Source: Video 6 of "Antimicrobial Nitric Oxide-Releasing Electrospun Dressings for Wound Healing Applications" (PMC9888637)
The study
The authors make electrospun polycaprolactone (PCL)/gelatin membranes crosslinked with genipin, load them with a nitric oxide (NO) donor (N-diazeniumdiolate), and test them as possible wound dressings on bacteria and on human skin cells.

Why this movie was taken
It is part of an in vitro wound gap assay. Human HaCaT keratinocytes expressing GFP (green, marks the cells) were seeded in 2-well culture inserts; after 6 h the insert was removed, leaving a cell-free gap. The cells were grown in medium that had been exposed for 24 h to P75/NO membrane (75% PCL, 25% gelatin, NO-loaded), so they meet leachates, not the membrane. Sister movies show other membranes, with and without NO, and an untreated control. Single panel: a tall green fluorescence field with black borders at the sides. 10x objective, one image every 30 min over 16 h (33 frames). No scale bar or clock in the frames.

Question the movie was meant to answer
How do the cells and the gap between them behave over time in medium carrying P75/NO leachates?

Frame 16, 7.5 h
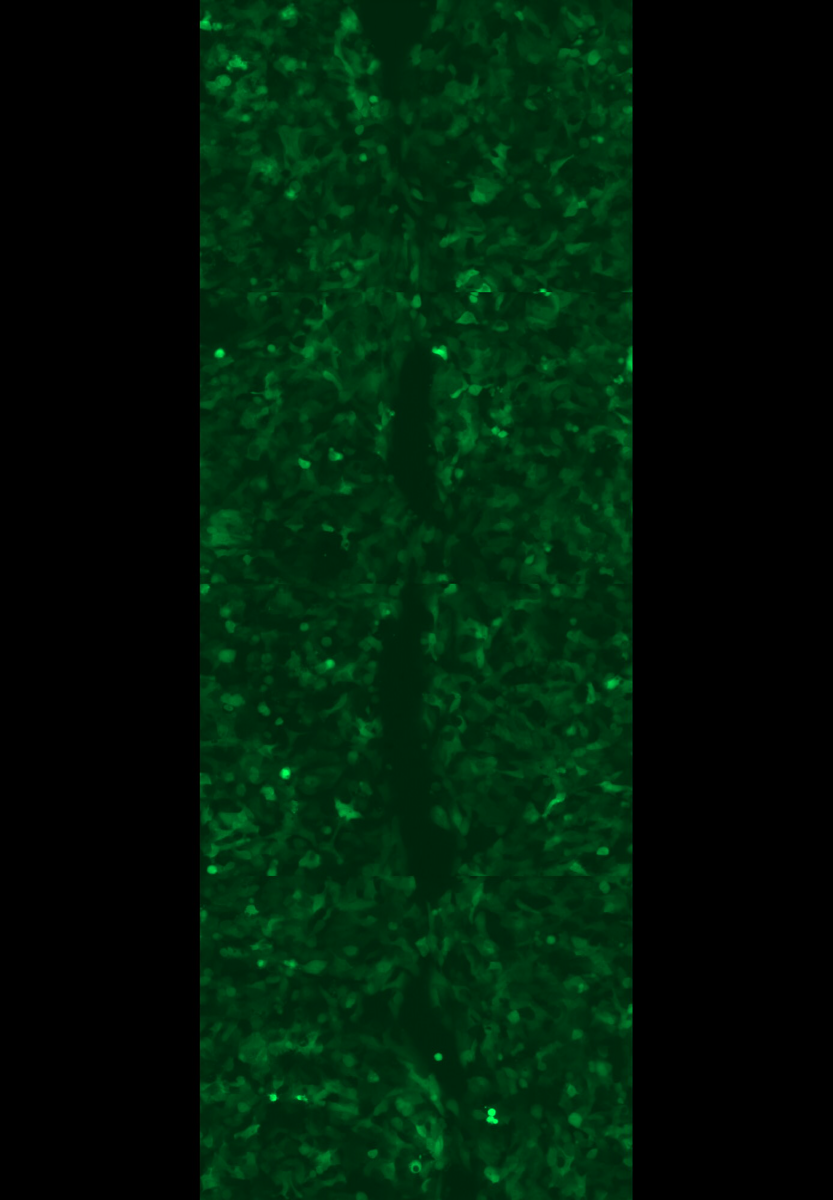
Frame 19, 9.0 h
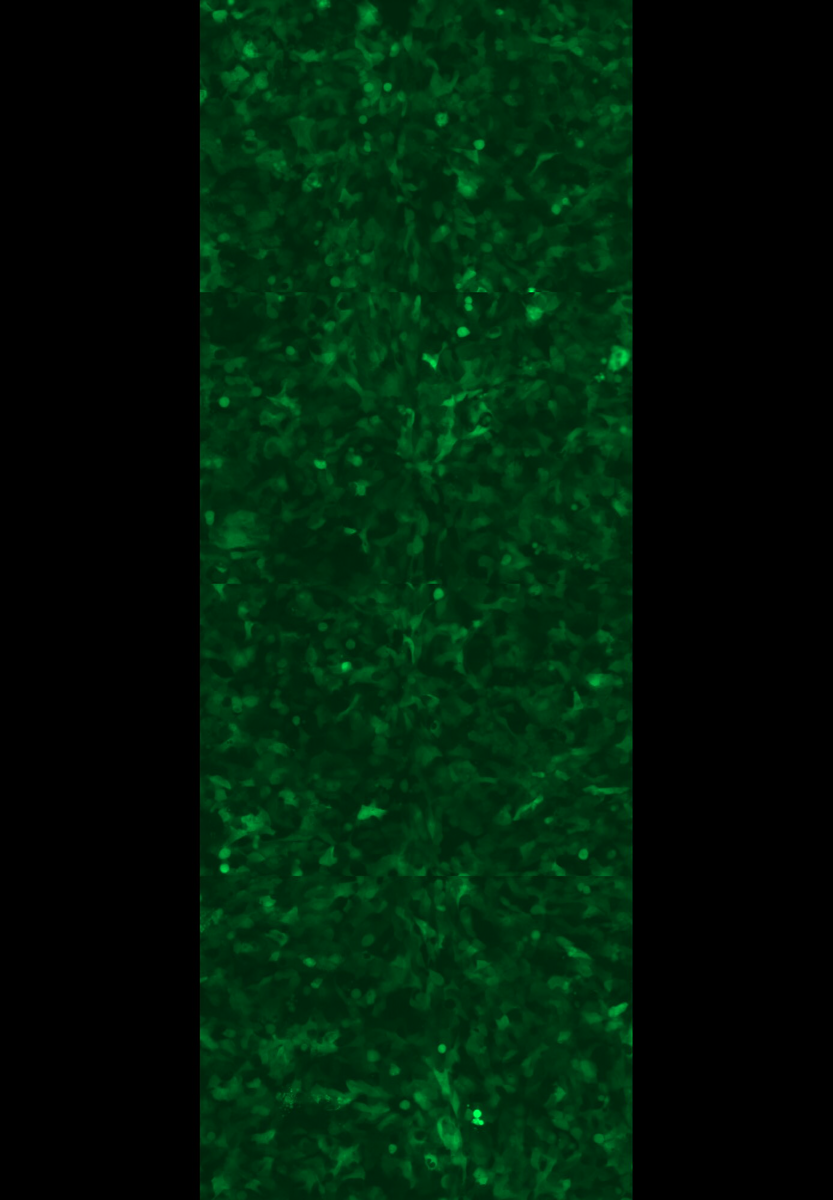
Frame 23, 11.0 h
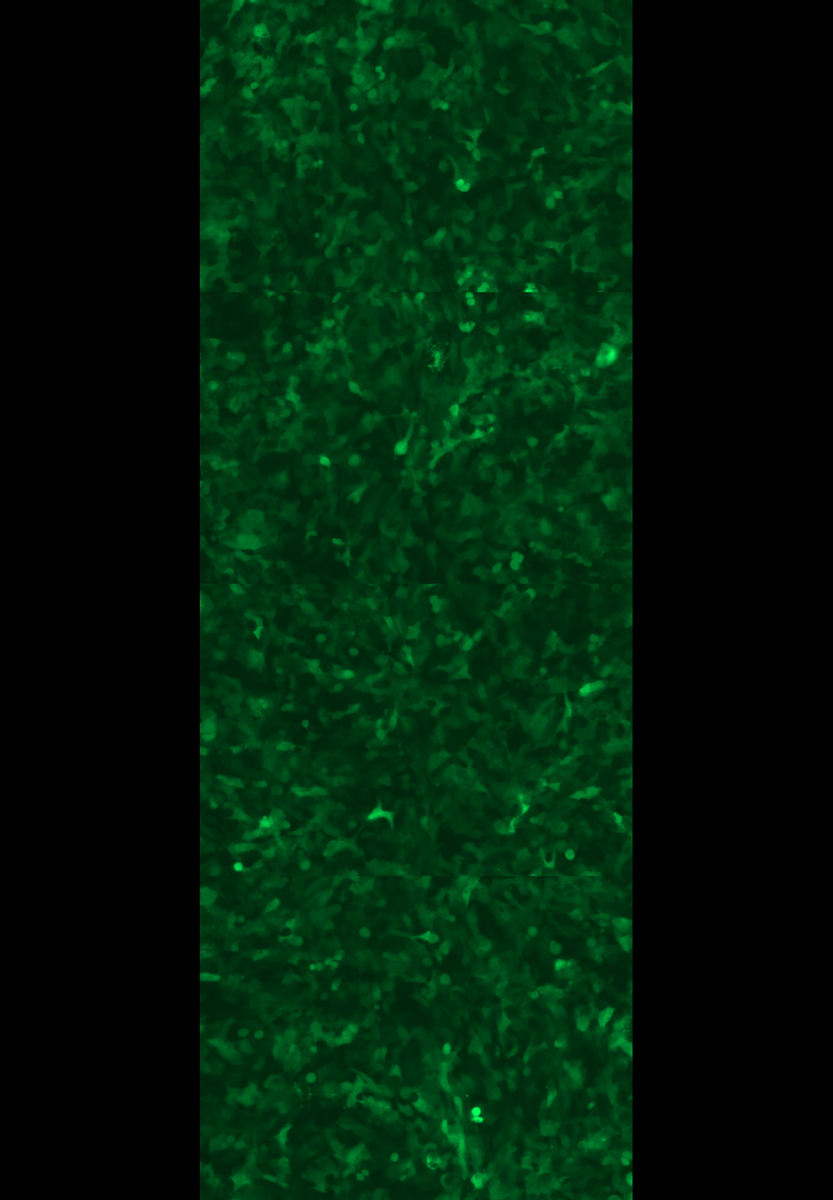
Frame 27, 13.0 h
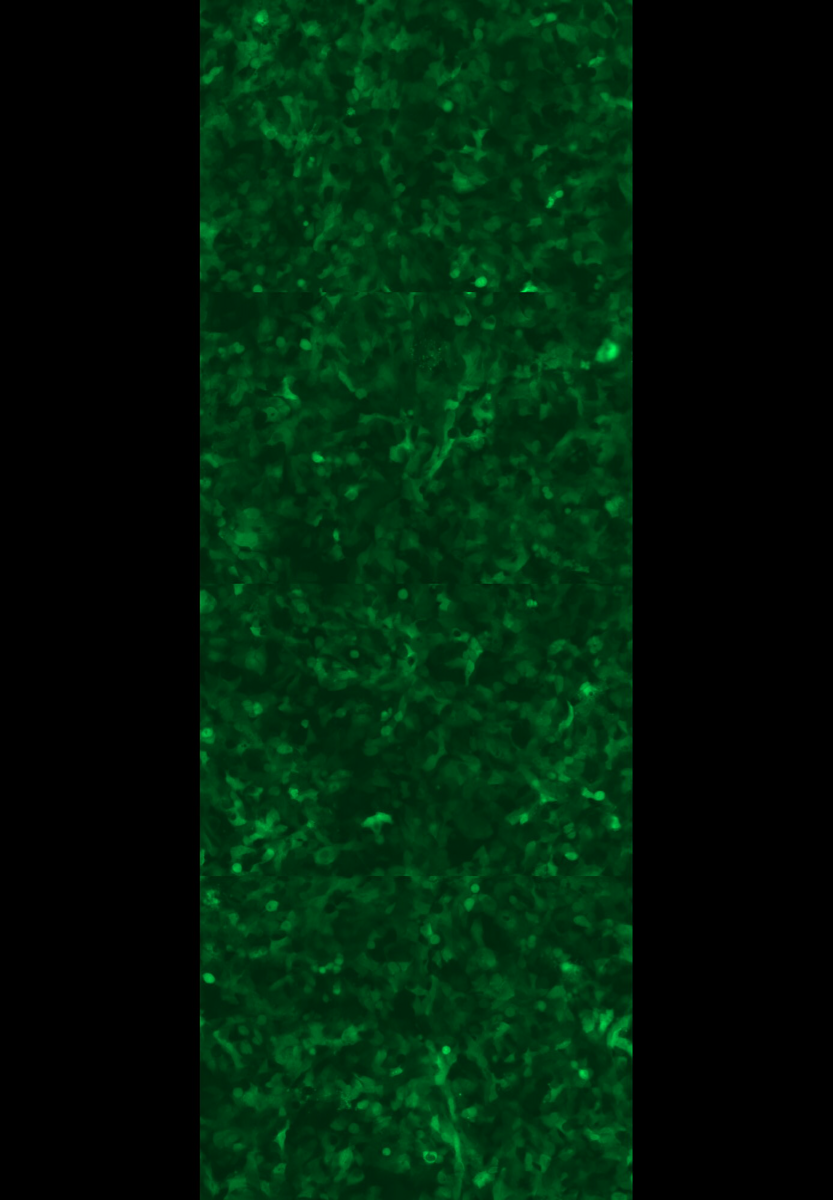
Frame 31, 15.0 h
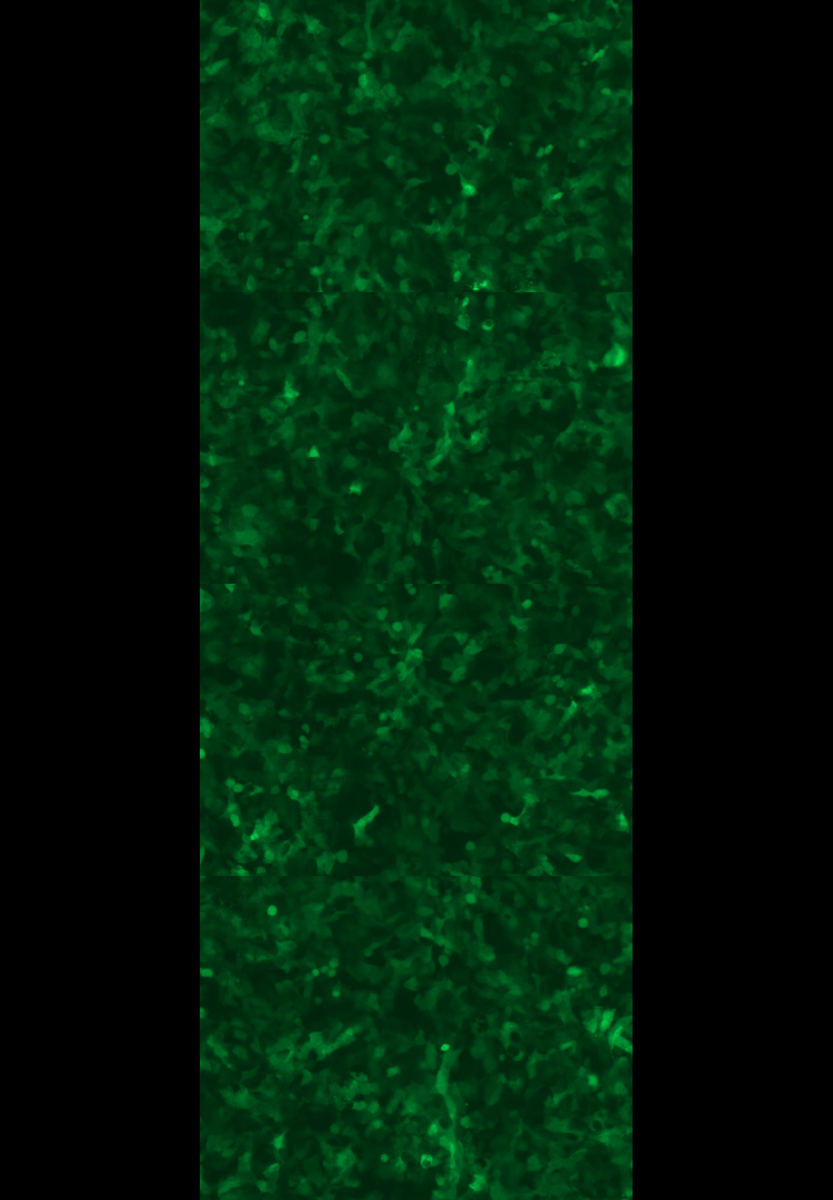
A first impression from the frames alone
The sheet stops from the seam backward and then recoils outward. Earlier notes record cells at the seam stopping by about 9.5 h, far followers by 10.5-11 h, then a small outward drift fading by about 13 h. This resembles a jamming or compression front followed by relaxation. Collision pulses and mechanical waves are known in other epithelia, but a measured backward stop with recoil could give an in-plane stiffness and relaxation time for the keratinocyte sheet. Similar reversal in sister movies argues against a leachate-specific effect.

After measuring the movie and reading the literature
Meeting skin-cell sheets stop, then rebound slightly
When two sheets of human skin cells meet and close a gap, the halt spreads backward from the meeting line over one to three hours, and in the wells that closed early enough the sheets then slid back a few percent of the distance they had travelled.

Three gaps come first. No fixed fiducial could be found; the patch I tried moved with the tissue. Density, stress and polarity were not measured, so cause is untested. And only two wells sample the recoil for long.

Two keratinocyte sheets closing a gap must stop when they meet. The first reader saw the stop begin at the seam and run backward, followed by an outward creep. Both are there.

In P75/NO the cells at the seam have stopped by 9.2 h and those ~200 px behind by 10.9-11.0 h, a front of about 80 px/h or 175 µm/h (scale approximate). The same backward order appears in 45 of 48 tile-sides across six movies, untreated control included, with speeds from 40 to 206 px/h. All 4 of 4 tiles of P75/NO then turn outward at 10.5-11.4 h. In a fixed window each moves 3.0-3.8 px per side, more than the -1.5 to +2.0 px seen along the seam. Matching frame 23 directly to 31 gives -4.2/+4.2 px, about 4% of the travel. Reversal reaches more distant cells later in 4/4 tiles, though the peak outward speed is ordered in only 2/4.

Stage drift and scale change do not fit: the sides move oppositely, shared drift is negligible, no vertical scaling matches, and other wells flow inward at the same hours.

Reversal occurs in 18 of 24 tiles, ordered by closure: the slowest well, P75, shows none. Only 11 tiles have four or more intervals after reversal. The recoil dies by about 14.5 h in P75/NO, but 3 of 4 tiles of P50/NO still move outward at the end, so damping is a one-well result. The two clearest wells are NO wells because they closed first; control reverses too, briefly.

In P75/NO the sheet shortens behind the contact line and the centre then partly re-lengthens. Stored pressure would explain this, but control and P50 reverse without net shortening from the start of the movie, which leaves room for return from stretch or for cells actively turning away. Jamming and stiffness are not established.

The source paper plots percent closure only, and its supplement has no migration data. Colliding MDCK sheets are already known to reverse symmetrically after contact, with a modulus estimated from collision dynamics. What is left is a keratinocyte case with a stop-front speed: real, but a new case of a known kind.

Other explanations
1. Active repolarisation by contact inhibition of locomotion, relayed backward (about 40% that it contributes materially; can coexist with pressure). For: reversal is delayed with distance; does not need net compression, which suits control and P50. Against: nothing decisive; polarity not imaged.
2. Fused sheet expanding toward outer free edges beyond the field, as in MDCK collisions (about 20%). For: outward motion persists in 3/4 tiles of P50/NO. Against: displacement falls off toward the field edge and the flanks are shortening; it dies in P75/NO.
3. Stage, stitch, focus or magnification change (under 3%). Against; but no fixed fiducial could be used.
4. Random wandering of a confluent sheet (about 5% for P75/NO; about 30% for the short tails in control, P50 and P25). For: along-seam drift in single tiles is 2-3 px, and 3 of 18 tiles fail the along-seam comparison. Against: 4/4 tiles in P75/NO in a fixed window.
5. NO by-product effect (about 3%). The two clearest wells are both NO wells, but they also close first; untreated control reverses in 4/4 tiles, mostly briefly. One movie per condition cannot test it.
6. Proliferation pressure (about 10% as main driver): not measured.

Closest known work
PMC9276766 (opened; Heinrich et al. 2022): PIV kymographs of homotypic MDCK collisions; 'cells around the tissue boundary symmetrically reversed their velocity shortly after collision; convergent motion became divergent'; a bulk modulus (~2 kPa) was estimated from collision dynamics; homotypic MCF10A had similar boundary dynamics. SAME: convergence, contact, symmetric reversal, and stiffness from collisions. DIFFERS: cell type; there the fused tissue goes on expanding; the passages I read give no backward stop-front speed. LEFT AS NEW: the keratinocyte case, the stop-front speed, and, in one well only, the dying away.
PMC4109844 (opened): backward waves in DA3/MDCK wound assays, wave analyses other than coordination limited to before first contact.
PMC11378474 (opened): review; colliding flows accumulate compressive stress; head-on contact repolarises cells and can lead to jamming.
PMC5990758 (search abstract only): backward velocity waves in collective migration without proliferation.
Deformation waves at Eph/ephrin boundaries: recalled lead; the search did not return it.

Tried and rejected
One fixed late window for all rows: in P50/NO it mixed a late-closing tile still moving inward (-3.1 px) with recoiling tiles; re-measured per tile. Planar fit of stop times gave unstable speeds (315 px/h for P75/NO, negative for P25); replaced by column fits, first in P75/NO, then in all six movies and all tiles. Row-wise closure detection was unreliable in P75/NO. My earlier claim that the recoil pulse travels outward at the pace of the stop front rested on tile-pooled peak times; per tile the peak is ordered in only 2/4, so only the ordering of reversal time is kept. The fitted 0.7 h decay time is dropped: too few points, and not reproduced in P50/NO. The row-bootstrap interval of 3.25-4.37 px is dropped because rows are correlated. A would-be fiducial moved with the tissue.

